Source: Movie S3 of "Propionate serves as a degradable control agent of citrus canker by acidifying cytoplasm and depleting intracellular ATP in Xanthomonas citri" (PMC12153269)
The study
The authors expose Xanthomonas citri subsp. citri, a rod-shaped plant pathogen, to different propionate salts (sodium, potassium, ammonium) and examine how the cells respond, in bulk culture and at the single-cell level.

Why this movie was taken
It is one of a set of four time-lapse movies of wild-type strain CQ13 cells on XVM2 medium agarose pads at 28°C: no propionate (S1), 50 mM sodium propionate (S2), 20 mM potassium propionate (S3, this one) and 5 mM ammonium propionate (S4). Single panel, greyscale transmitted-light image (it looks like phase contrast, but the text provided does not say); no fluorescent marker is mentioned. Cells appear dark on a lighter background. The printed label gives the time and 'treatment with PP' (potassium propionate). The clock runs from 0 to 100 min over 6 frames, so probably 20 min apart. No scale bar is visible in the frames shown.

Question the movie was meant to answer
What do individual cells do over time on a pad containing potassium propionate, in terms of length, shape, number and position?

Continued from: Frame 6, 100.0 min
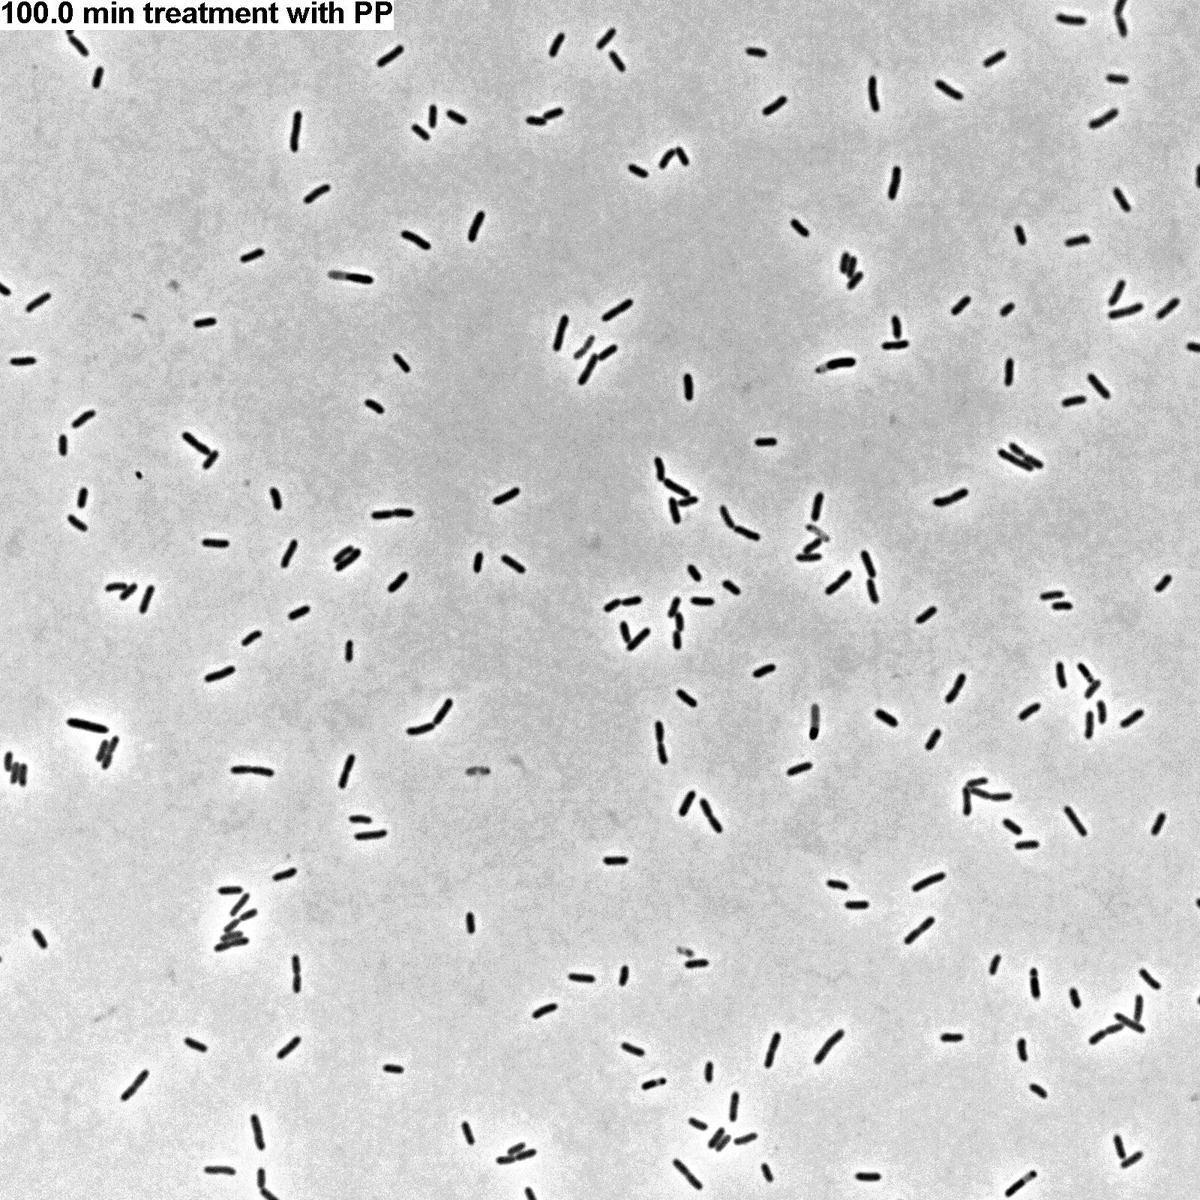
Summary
*Xanthomonas citri* cells normally lengthen by adding side wall, then constrict at midcell and split. Their cytoplasm stays pressed against the wall by turgor, which depends on a sealed membrane and controlled ion balance. At 0 min the pad carries short rods, longer rods and constricted or joined pairs, a population caught mid-cycle, plus a few pale or partly pale cells. Over the next 100 min the intact rods neither measurably lengthen nor divide, and joined pairs stay joined, while untreated cells in the same medium start lengthening within 20 min and gain about half in area by 100 min. In contrast, the cytoplasm of a few treated cells changes within nearly fixed outlines. Two rods that were partly pale refill by 40 min and retract again by 60 min. Two small rods dense until 40 min have pale regions at 60 min and are dense again at 80 min. This probably reflects transient plasmolysis. A pair with one half faded at 60 and 80 min partly regains density at 100 min, while some ghosts never recover. Widespread lysis is absent. Propionate may stall growth by acidifying the cytoplasm or blocking metabolism, but neither is measured here.

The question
Cells on the potassium propionate pad keep their length, shape, number and nearly their positions for 100 min. Comparing 0 with 100 min shows this best: rods match one for one, their median length is unchanged to within a percent, bent and constricted pairs persist, and no new daughters or clusters appear. On the untreated pad the same time takes 149 separable rods or groups to 223. The stall is therefore not a lag imposed by the medium. The sodium and ammonium propionate pads stall too, so propionate is a likelier cause than potassium, although doses differ and there is no plain-salt pad. One caution is that rods on all three propionate pads are already about a quarter shorter than untreated rods at 0 min, so earlier exposure or a different starting culture could contribute. One isolated rod turns slightly between 0 and 20 min, and another slides and returns around 40 min, both probably passively. Internal appearance changes in only a few cells, clearest at 40, 60 and 80 min. Viability and motility cannot be judged.

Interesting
1. Two small rods lose density locally at 60 min and regain it by 80 min, and two longer rods refill at 40 min only to retract again at 60. This may be reversible cytoplasmic retraction after brief failures of ion balance; several changes fall in the same 20 min, so a shared disturbance of the pad is possible. A pole also retracts in one rod on sodium propionate, so potassium is not required. I am fairly confident of the change, less of the cause. Faster imaging with membrane, cytoplasmic and membrane-potential reporters, on propionate, potassium chloride and untreated pads, would test it.

2. One constricted pair has a slightly paler half from 0 to 40 min, that half fades up to the junction at 60 and 80 while its partner becomes denser, and at 100 min the dense region crosses back over the constriction. The halves probably still share cytoplasm, which shrinks and refills, though leaky compartments are possible. I am moderately sure, since focus may exaggerate it. Membrane dye and photobleaching of cytoplasmic GFP would show whether a septum separates its halves.

3. Constricted cells stop at whatever stage they began, suggesting that division stalls along with elongation; on the untreated pad comparable cells split and their daughters swing apart. I am fairly sure that none visibly separates here, less sure whether arrest is reversible. Tracking FtsZ and labelled new wall, then washing propionate out, would distinguish reversible arrest from death.

